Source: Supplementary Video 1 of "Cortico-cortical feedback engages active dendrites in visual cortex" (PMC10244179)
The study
The authors map how a higher visual area (LM) influences primary visual cortex (V1) in living mice, and use two-photon imaging to study how layer 5 pyramidal neurons in V1 handle inputs in their apical tuft dendrites.

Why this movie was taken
It is an example recording from the ultrasparse dendritic imaging experiments, made during visual stimulation (gratings of different shapes placed relative to the neuron's receptive field). Tlx3-cre mice received viruses so that only a few layer 5 neurons express the calcium sensor GCaMP6s (grey, brighter when calcium rises). Single panel: one dendritic branch of one V1 neuron. The label "proximal" marks the end nearer the cell body. Acquired at 26 Hz and downsampled fourfold in time, so about 0.15 s per downsampled frame; whether playback frames match these one to one is not stated. No clock, scale bar or stimulus marker is visible in the frames supplied.

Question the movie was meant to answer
Does calcium change along this branch and its spines during the recording, and if so, when, where and how far does each change extend?

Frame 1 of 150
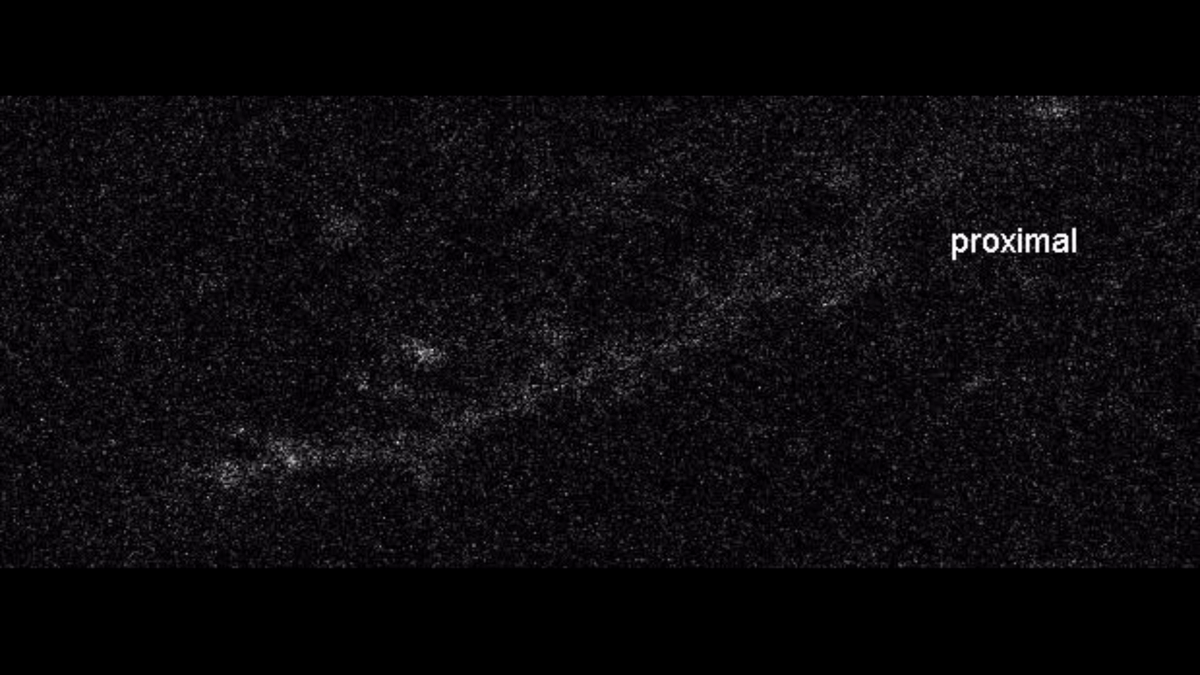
This branch belongs to the apical tuft of a layer 5 pyramidal neuron, where spines receive excitatory synapses, including feedback from higher areas such as LM. In such neurons, glutamate opens AMPA and NMDA receptors, and calcium entering a single spine is largely confined by its thin neck. If enough nearby inputs coincide, NMDA receptors and voltage-gated calcium channels can drive a regenerative event in the shaft, while back-propagating action potentials or tuft-wide calcium spikes can fill the whole branch. GCaMP6s reports these calcium rises, but its slow decay outlasts the electrical events. The recording can therefore test whether activity during the gratings stays in single spines, occupies a segment or invades the whole branch.

At this moment the branch looks close to rest: GCaMP6s is faint and fairly even along the shaft from the proximal end, so no branch-wide calcium event is evident. The distal end holds slightly brighter spots, and a short stub off the shaft is probably a spine. A brighter patch lies beside the distal half without a visible connection; it could be a spine head with an unresolved neck or a piece of another process. One frame cannot separate raised calcium from more sensor or volume in focus.

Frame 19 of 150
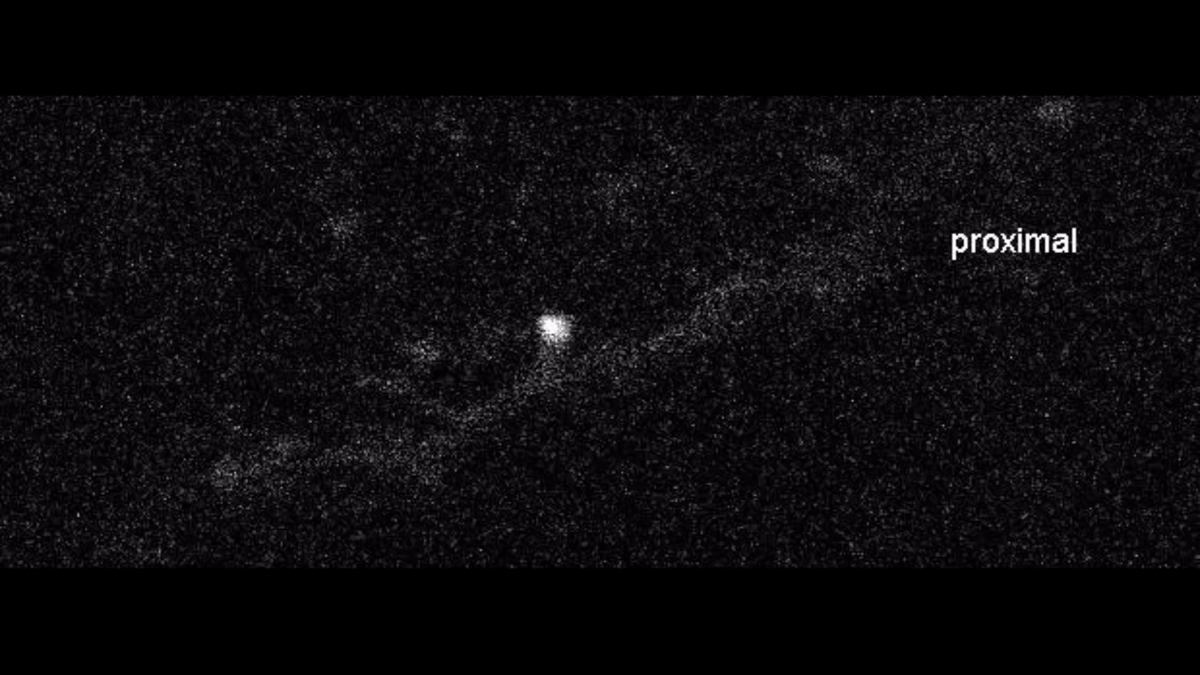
A single spine has taken up calcium while its parent branch stays near rest. Its head, on a short neck off the middle of the branch, was barely above background until just before this frame; GCaMP6s there is now far brighter than anywhere else. The rise took no more than three playback frames, under about half a second if these match the downsampled frames. The slight shift of the branch cannot readily explain so large and local a change.

The neck and the shaft at its base are faintly visible, but the shaft on either side has not brightened, nor have other spines. This argues against a back-propagating action potential or a dendritic spike filling the branch. Probably glutamate released onto this spine opened NMDA receptors, and the neck kept most of the calcium in the head. Whether the input came from LM, or was driven by a grating, cannot be told here.

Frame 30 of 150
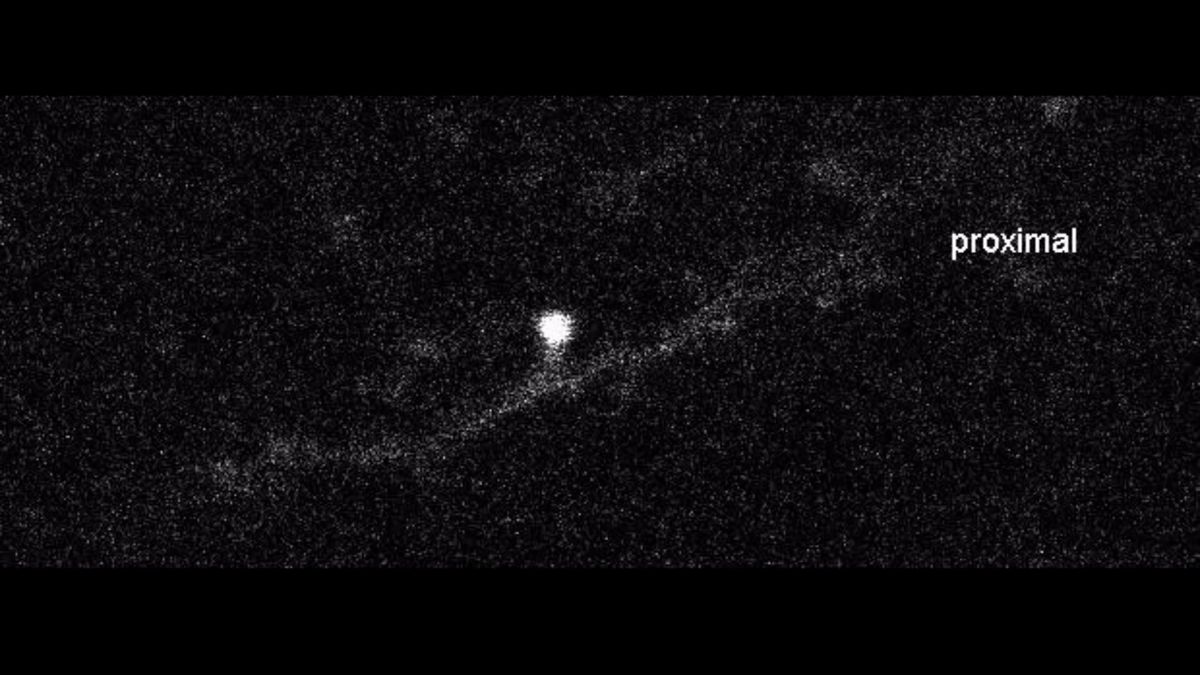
The same spine appears to have been activated again before its first calcium rise had cleared. GCaMP6s in the head peaked at about frames 21 and 22, lost roughly two-fifths of its rise by frame 27, then climbed back to its peak by frame 30. The fade spans about 0.8 s and the return about 0.5 s, if playback matches the downsampled frames. Slow decay followed by a faster rise suggests calcium clearance and sensor unbinding, then a fresh entry, probably from renewed glutamate release by the same axon. Shaft away from the spine does not dip and recover with it, so focus is an unlikely cause.

The neck does not seal the head completely. The shaft at its base more than doubles by frame 24, dips near frame 28 and recovers by frame 30, following the head. Tissue equally far from the head but off the shaft stays dark, so this is not glow. The shaft rise is about a sixth of the head's and fades within about two head widths, which suits calcium or calcium-bound sensor leaking through the neck. Neighbouring spines show no matching rise, so repeated input has not triggered a detectable branch-wide event.

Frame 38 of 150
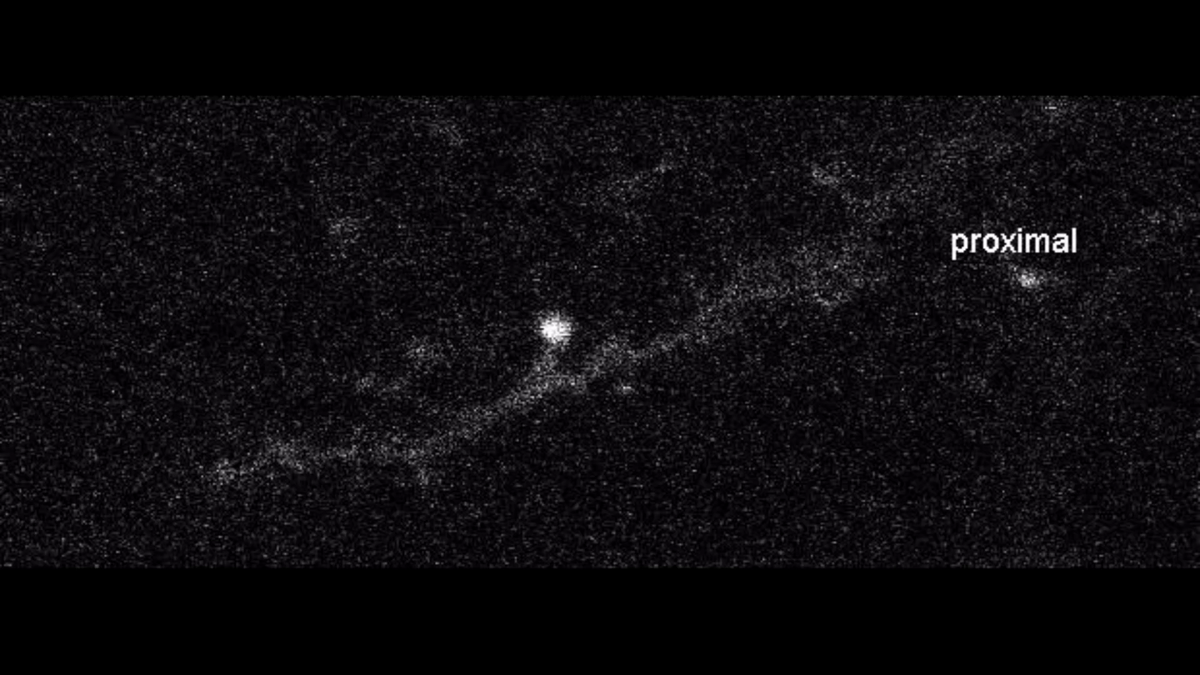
The active spine is now clearing its second calcium load. GCaMP6s in the head stays near the display ceiling until about frame 36, then dims through frames 37 and 38, roughly 1.2 s after the previous note if playback matches the downsampled frames. Pumps and exchangers are probably removing calcium while the sensor slowly unbinds it; saturation of the image could hide further small inputs during the plateau. The shaft at the base of the neck stays more than twice its resting level throughout, so the leak from this head is sustained, but it still fades within about two head widths and no other spine joins in.

A second small head-like spot beside the distal half is bright in frame 31 alone and gone by frame 32. GCaMP6s cannot fade that fast, and the branch's distal end shifted in the same frame, so tissue movement through focus is likelier than a synaptic event. The unconnected patch close to it brightens in frames 31 to 33, perhaps for the same reason. A spot near the proximal label, with no visible connection to this branch, brightens sharply at frame 38, as it did more weakly at frame 26; whether it is calcium depends on whether it persists.

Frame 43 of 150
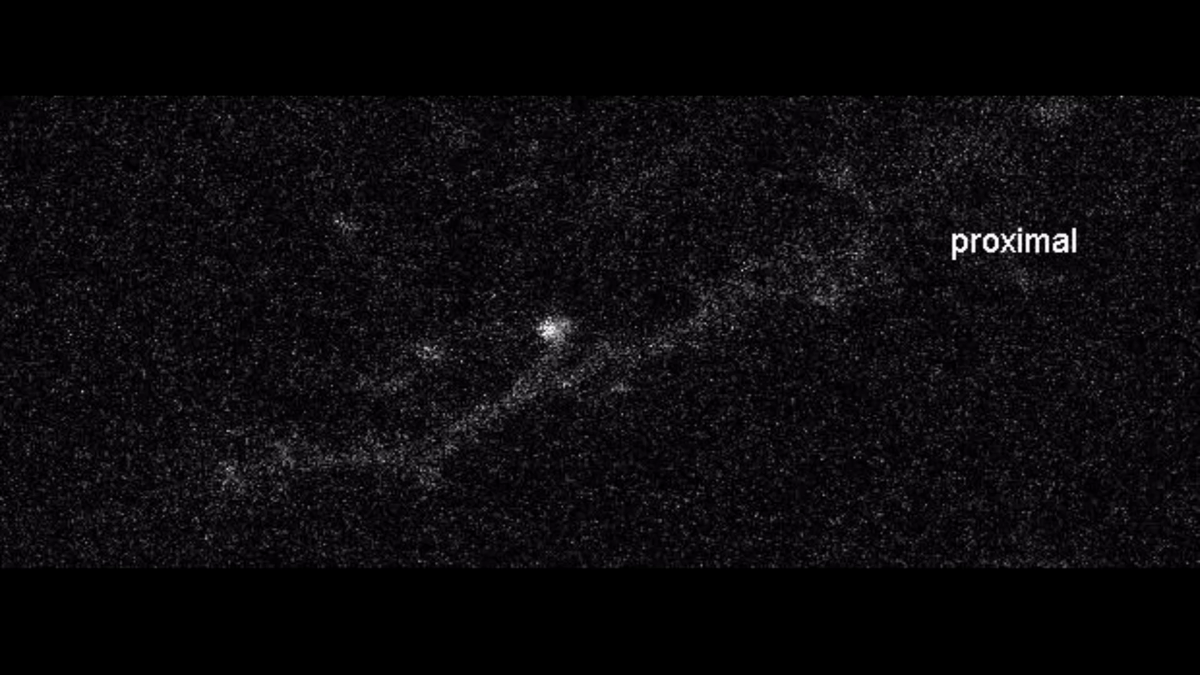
The active spine keeps clearing calcium, with no sign of a third large input: GCaMP6s in its head falls over about 0.8 s, if playback matches the downsampled frames, yet remains several times its starting level. A fresh entry large enough to match the earlier ones would have interrupted this decline. The raised shaft signal at the base of the neck holds until about frame 40 and then drops by roughly two-fifths by frame 43, so the leaked load is ending with the head's, although a focus change may take part in so quick a step. The signal never spreads beyond this short stretch, which suggests that extrusion and buffering in the shaft outpace the leak.

The spot near the proximal label peaked at frame 39, then faded stepwise and was nearly gone by frame 42. That graded loss suits a brief calcium rise in a small compartment, perhaps on another process, although drift out of focus remains possible. With no visible connection, it cannot be counted as activity of this branch.

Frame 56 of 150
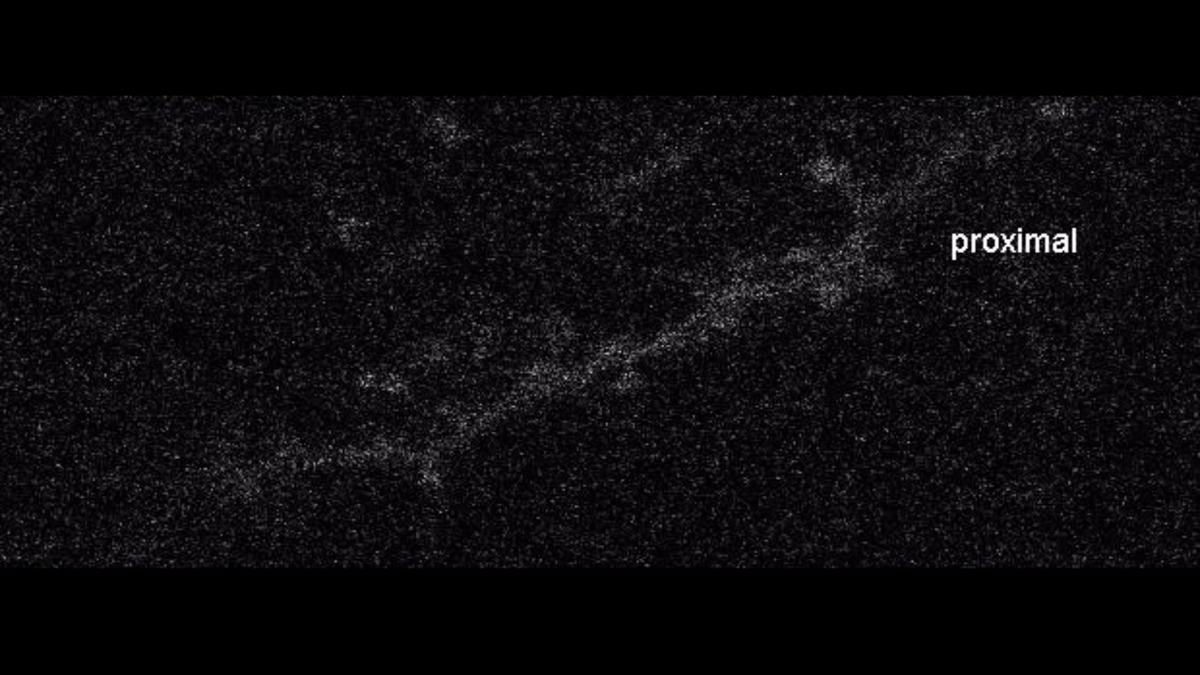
The active spine has finished clearing its calcium without a large third input. Apart from a small bump at frames 43 and 44, GCaMP6s in its head falls steadily, nears shaft level by frame 52 and is only a faint blur at frame 56. From the end of the plateau near frame 36, the decline takes about 2.5 s, losing half its height every 0.8 s or so if playback matches the downsampled frames. That pace reflects calcium removal combined with slow unbinding from the sensor, so the calcium itself probably fell sooner.

The shaft at the base of the neck settles with the head. Meanwhile the proximal half of the shaft brightens slowly, and a spine there, joined to it by a visible neck, shows its head more clearly from frame 49. The distal tip fades over the same period, so a tilt in focus is the simplest reading. No front spreads from the active spine and no abrupt branch-wide event appears.

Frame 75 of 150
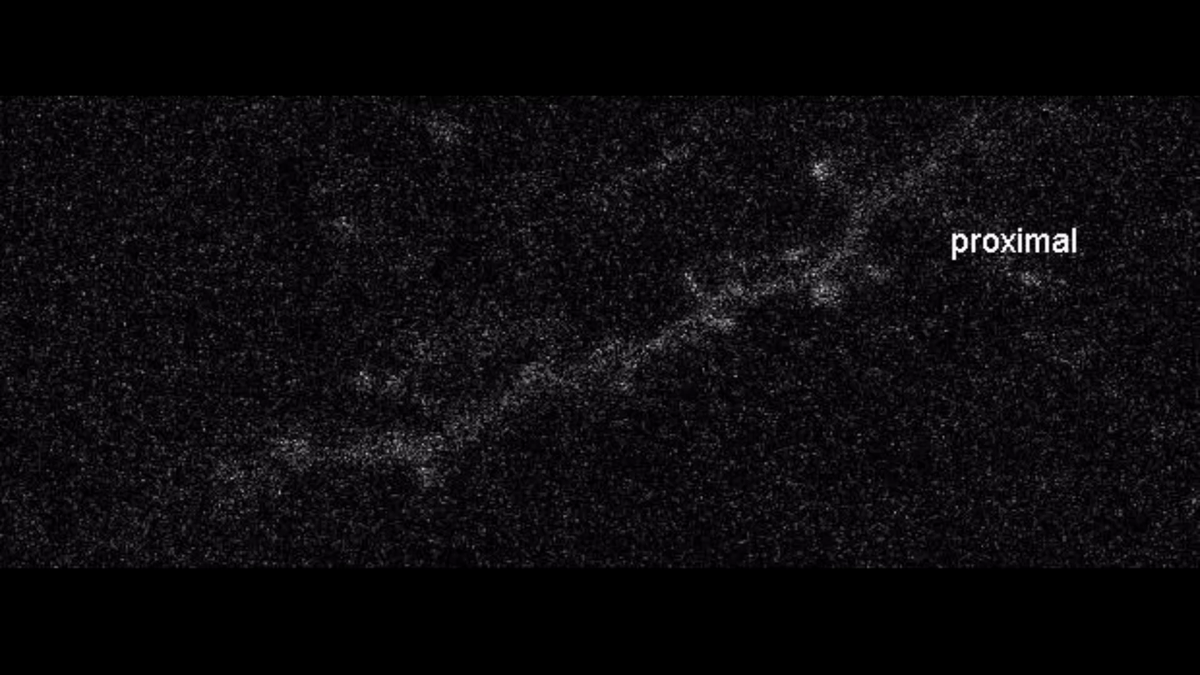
Most of the branch stays near rest for another 2.9 s, if playback matches the downsampled frames. The formerly active spine shows no renewed calcium entry, so its double activation has no visible delayed branch-wide consequence.

Two small distal sites probably do take up calcium. A patch near the tip doubles within one frame at frame 61, holds for about five frames and then falls. At frame 69 GCaMP6s about doubles in a small head bulging from the distal shaft, just distal to the short stub and on its opposite side, and rises less in the shaft beneath; both are back near rest by frame 73. These steps are abrupt, local and not shared by the structures around them, which suits weak input onto single spines better than slow drift. Nothing travels between the two sites, which are active about 1.2 s apart.

The proximal spine's persistent head signal favours resting sensor over a brief calcium transient. The unconnected spot near the proximal label flickers weakly, and drift through focus could explain that.

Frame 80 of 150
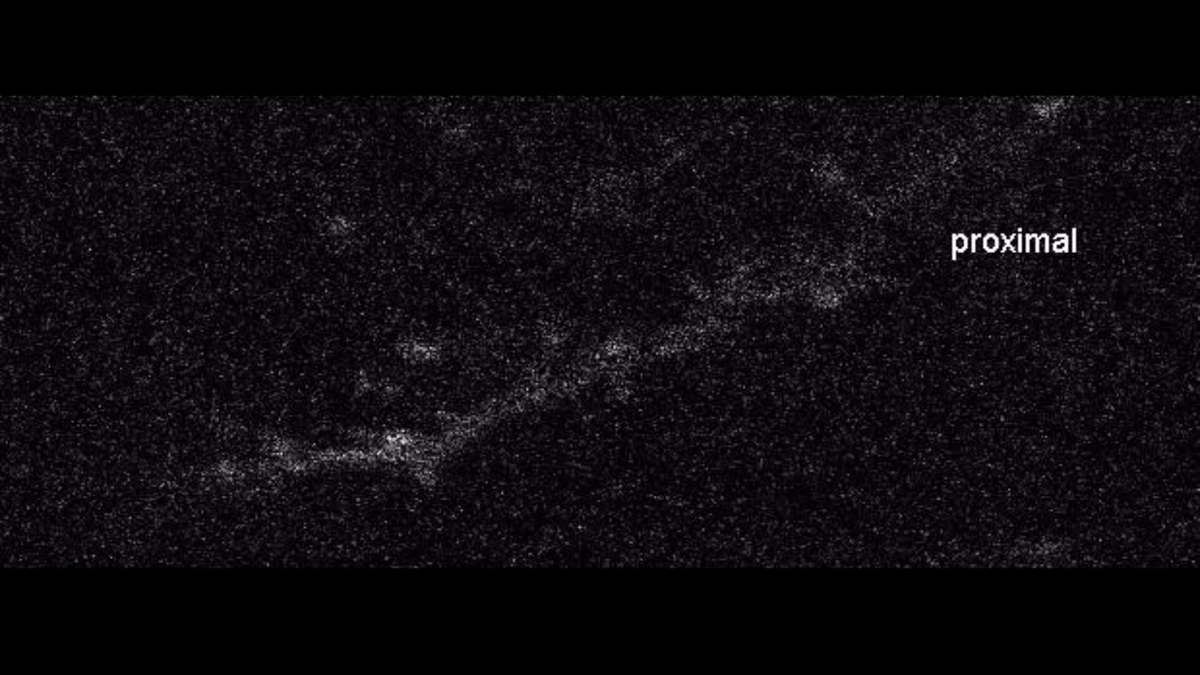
The small distal spine head opposite the stub takes up calcium again, more strongly than at frame 69. GCaMP6s there rises from frame 75 to about four times its resting level at frame 77 and stays high through frame 80, while the shaft beneath it roughly doubles. A load held for half a second, if playback matches the downsampled frames, fits synaptic input that continues or repeats, with some calcium or bound sensor entering the shaft.

Two smaller sites brighten at nearly the same time: a small spine on the proximal half at frames 74 to 77, and a point just proximal to the mid-branch spine at frames 77 to 79. The shaft between the sites shows no comparable rise and nothing travels from one to another, so a dendritic spike is unlikely; separate inputs fit better.

For these two weaker sites focus remains an alternative, because the proximal shaft dims by frame 80 just as they fade. The distal head does not fade with them. The unconnected patch beside the distal half brightens at frame 80, too late in this interval to judge.

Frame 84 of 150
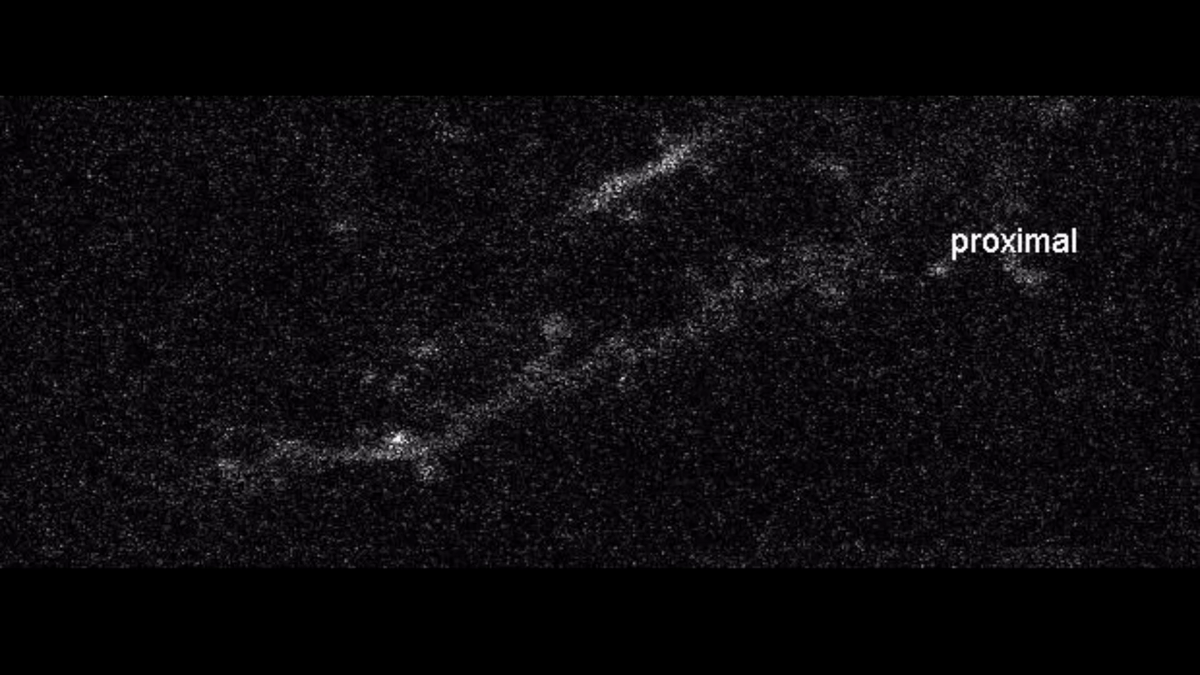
The distal spine head opposite the stub is still loaded with calcium, at three to four times its resting level since frame 77, and the shaft beneath it stays near double. This has lasted about a second, if playback matches the downsampled frames, so the input probably continues or repeats. The mid-branch point has faded and the proximal half has been dimmer since frame 80, a sign of drift in depth.

Between frames 83 and 84 a separate process, barely visible before, brightens more than fivefold, and small spots on either side of the proximal label light up in the same step. The imaged shaft hardly changes in that frame, so drift alone is an unlikely cause; a calcium rise in other neurites, perhaps of another labelled cell, fits better, with slow decay afterwards as the test. In a second recording of this branch, a calcium event fills its shaft and spines while this process and these spots stay dim, which suggests that they are not part of it.

The mid-branch spine head also brightens slightly in frames 83 and 84, far below its earlier loads, and this could be either a small input or refocusing.

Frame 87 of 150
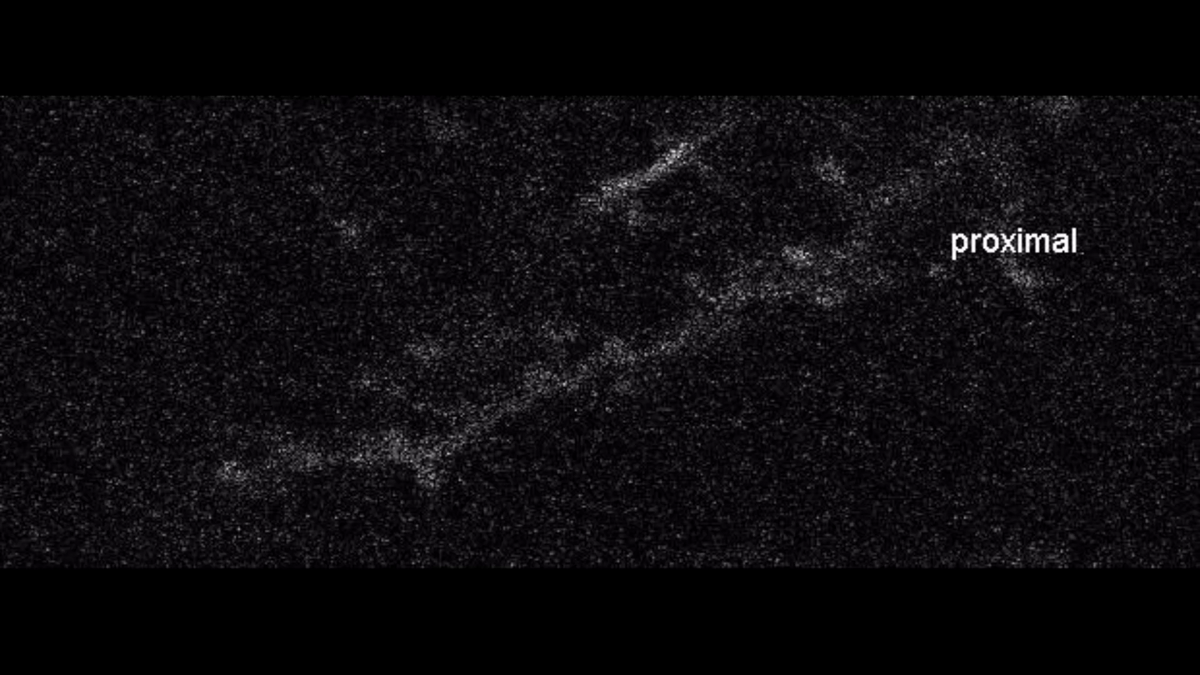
The separate process and the spots near the proximal label now behave as a calcium rise predicts: GCaMP6s in all of them climbs further at frame 85, then fades gradually through frame 87, remaining far above its earlier faint level. Their shared timing suggests neurites of one active cell, or of cells driven together. The imaged branch does not follow, so the event is not shared along this shaft.

On the branch, the distal spine head opposite the stub is finally clearing its calcium. GCaMP6s there drops to about half between frames 84 and 87 and merges with the shaft, after a bright phase of about 1.4 s if playback matches the downsampled frames, and the shaft beneath it falls too. This long plateau with a graded loss is good evidence for calcium entry at one spine with some leak into its shaft.

The mid-branch spine head fades as well, while the proximal shaft and a small spine on it sharpen, so some refocusing also occurs. Those smaller changes are too weak to call synaptic activity.

